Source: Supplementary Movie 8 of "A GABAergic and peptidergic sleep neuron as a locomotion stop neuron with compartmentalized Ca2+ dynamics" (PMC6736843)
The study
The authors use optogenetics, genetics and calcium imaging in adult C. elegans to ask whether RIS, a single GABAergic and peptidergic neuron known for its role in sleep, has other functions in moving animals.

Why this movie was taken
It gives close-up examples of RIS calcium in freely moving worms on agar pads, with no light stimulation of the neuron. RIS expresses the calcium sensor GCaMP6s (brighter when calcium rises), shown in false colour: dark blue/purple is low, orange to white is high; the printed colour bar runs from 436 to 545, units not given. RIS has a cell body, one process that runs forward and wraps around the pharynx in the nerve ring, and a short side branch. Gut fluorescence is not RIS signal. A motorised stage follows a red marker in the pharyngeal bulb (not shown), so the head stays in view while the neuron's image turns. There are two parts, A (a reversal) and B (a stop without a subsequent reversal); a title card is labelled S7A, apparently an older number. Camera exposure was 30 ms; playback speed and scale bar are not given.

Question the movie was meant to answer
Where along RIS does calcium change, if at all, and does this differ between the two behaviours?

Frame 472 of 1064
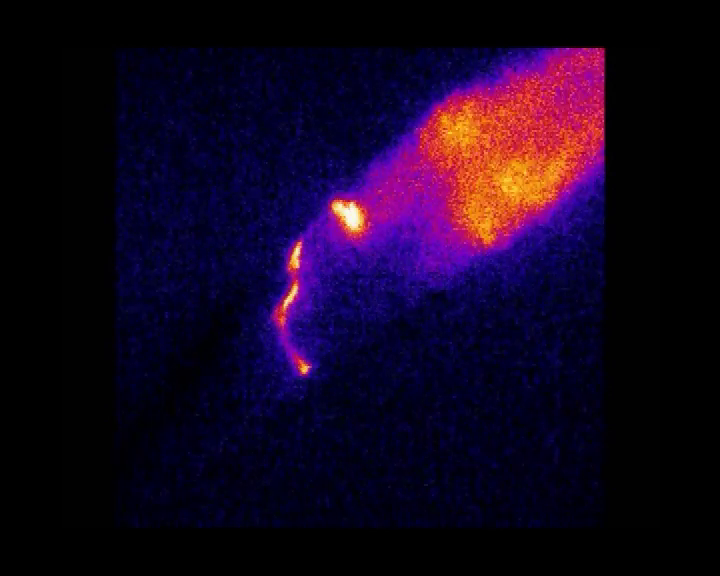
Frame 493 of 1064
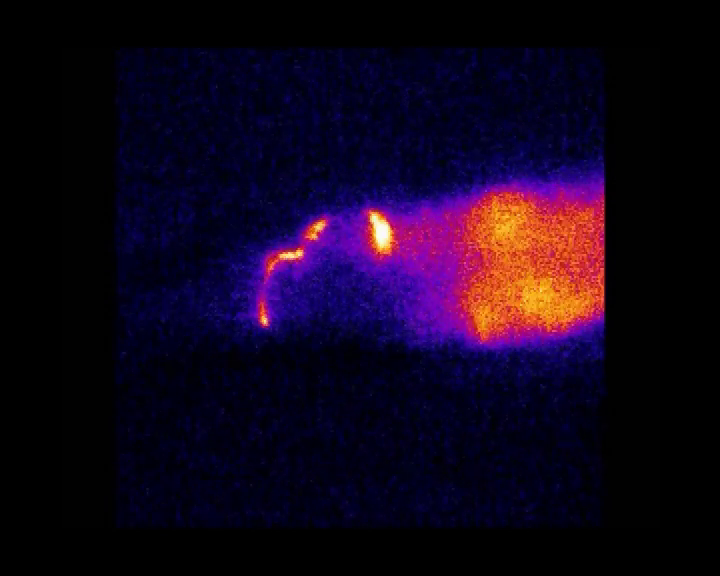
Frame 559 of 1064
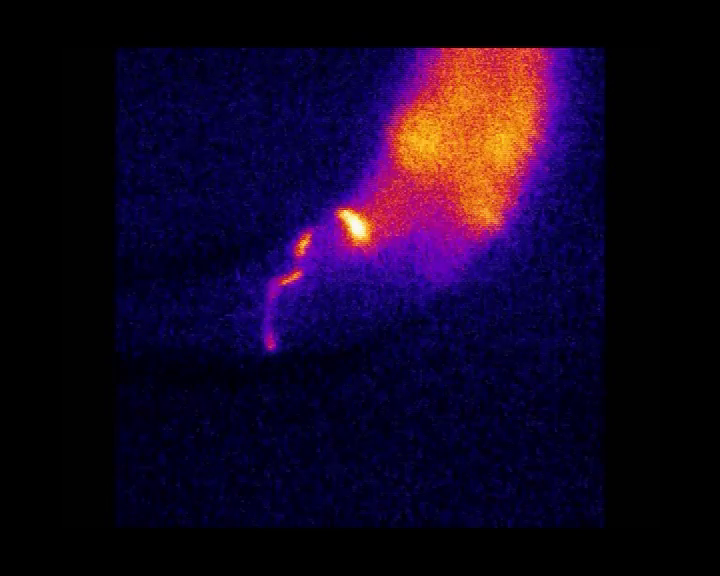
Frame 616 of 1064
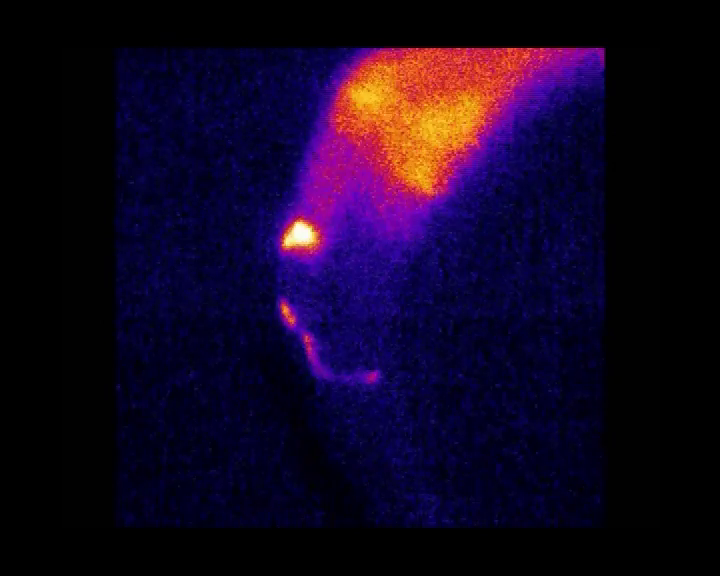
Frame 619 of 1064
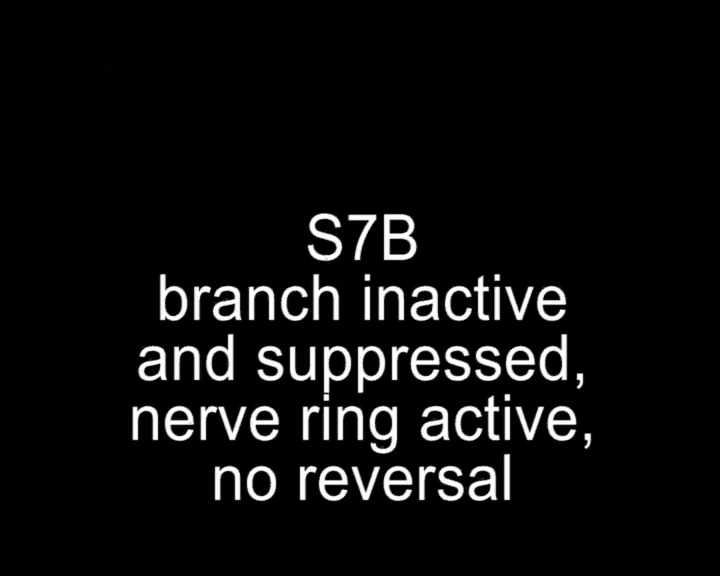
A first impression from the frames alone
Branch and ring lose calcium in opposite order in the two behaviours. Seen: in part A the patch nearest the cell body stays clearly bright at 559-616, while the ring stretch nears its starting level. In part B the spur between cell body and ring is bright at 936 but weak by 966, while the ring is still raised. Inference: a fixed difference in neurite thickness or calcium clearance would give the same order each time, so the flip points to separately controlled input, perhaps longer excitation in A or inhibition in B. The title cards give branch active versus inactive, but not this difference in decay order. Limits: one event each, different display scales, and a tilting branch.

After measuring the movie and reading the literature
Which part of a worm neuron dims first
In one clip each, a side branch of the worm's RIS neuron dims after the main process when the worm reverses and before it when the worm stops, but the one full stop in a second recording shows the opposite order, so a link to behaviour is not supported.

The tests that would settle this idea, a calcium-insensitive reference and receptor mutants, cannot be run on these movies, and the one full stop in another recording came out against it.

RIS is a single neuron with a process that loops through the nerve ring and a short side branch. The first reader saw the branch outlast the ring in the reversal clip and fade first in the stop clip, and inferred separately controlled inputs.

The pictures show this, in one event each. In part A the patch at the branch position keeps 92% of its rise at frames 540-565, when ring regions keep 6-28%. It also rises late, at frame 219 against 165-169. In part B the branch keeps 21% at 961-969 while the ring's body keeps 43-57%; but the tip keeps only 25%, and at 945-951 the branch had not yet fallen. The patch is probably the branch by position, though adjoining process cannot be separated.

Movies 6 and 7 show one further recording. In Movie 6 the branch outlasts the ring at half-decay in 2 of 2 reversals, but also in the only full stop (89 against 53 frames); it ends first in 2 of 3 slowings, one by a single sample. At 30% of peak the summed branch outlasts the ring in 6 of 6 events. Pooled, the branch outlasts in 3 of 3 reversals and 2 of 5 other events, a lean towards the idea on too few events. Movie 7's colour readout does not show the branch outlasting the tip in reversals, and the paper's mean of 11 reversals has the branch ending first. The order depends on event and on measure.

Motion weakens it further. Between events the branch readout swings about every 56 frames, to values comparable with event peaks; the authors called the periodic signal in Fig. 5c motion, though they held branch signals to be well above it. In part B, baseline branch brightness follows the neuron's apparent length (r = -0.57), and the tip drops and rebounds within a few frames. Against a motion account, the branch does not rebound with the ring.

The best account is a branch that often lags the ring, seen through strong posture effects, with one stop in which it faded early. Individual variation is the nearest rival. That motion ended the part B signal is inferred, not shown.

The source paper establishes compartmentalised calcium and links the branch to reversals. It does not discuss decay order in what I read, though Fig. 5d, very probably the part A event, plots the lingering branch. Searches found no other report.

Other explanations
1. True variation between single events or worms (about 25%). For: n = 1 per part; Movie 6 slowings go both ways. Against: nothing decisive.

2. Behaviour-linked input, longer excitation in reversals or inhibition in stops (about 12%). For: Fig. 7a,b differ by behaviour, with a branch dip about 750 ms before the peak in unpaired events; pooled half-decay 3 of 3 reversals against 2 of 5 others. Against: the Movie 6 stop (89/53); 6 of 6 events in the same order at the 30% level; and Fig. 7a, the mean of 11 reversal events, where branch significance ends by about +0.2 s while the ring stays raised to +1 s, the reverse of part A. Fig. 7 covers only 1 s after the peak.

3. Fixed thickness or clearance difference alone (about 5%). For: branch later in most summed measures. Against: part B, if real.

4. Display scaling or bleaching (about 3%). Gut level in A does not fall while the ring dims, and fractions are taken within each part. Clipping at A's peak remains.

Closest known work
Nearest: PMC6736843 (source, opened). Same neuron and regions; compartmentalised calcium that differs with reversal; Fig. 5d plots the long branch signal. It does not discuss decay order, and its average shows the branch ending before the ring in reversals. What is left as new is only a description of decay order in single events, without a supported link to behaviour.

PMC7053779 (opened, passages): cites the source for nerve-ring transients during pauses, with larger signals reaching the soma in sleep; nothing found on branch kinetics.

PMC13187321 (opened, passages): axonal compartments of RIA in moving worms, tied to dorsal and ventral head bends; another neuron, no ring-versus-branch decay. It shows that bend-locked signals can be real as well as artefactual.

PMC6325537 (search result only, not opened): RIA encodes head orientation and sensory stimuli.

Four searches returned no other paper on RIS branch-versus-ring decay.

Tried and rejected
The first automatic trace of part A lost the path around 436-500, and a second, run backwards, failed at about 230-260 and 345-425; the two were merged and filtered by path length and by a dark gap after the cell body, leaving few frames in some bins, as few as 2 of 10 early on. Movie 7's schematic colours saturate and my colour-to-scalar rule fails for NR corner and stem, so only NR tip and Br were used. A direct correlation of Movies 6 and 7 crashed without output; their identity rests on event frames 115/440/720/1020/1460/1840 against about 60/221/363/515/735/927. Playback rate was not assumed.

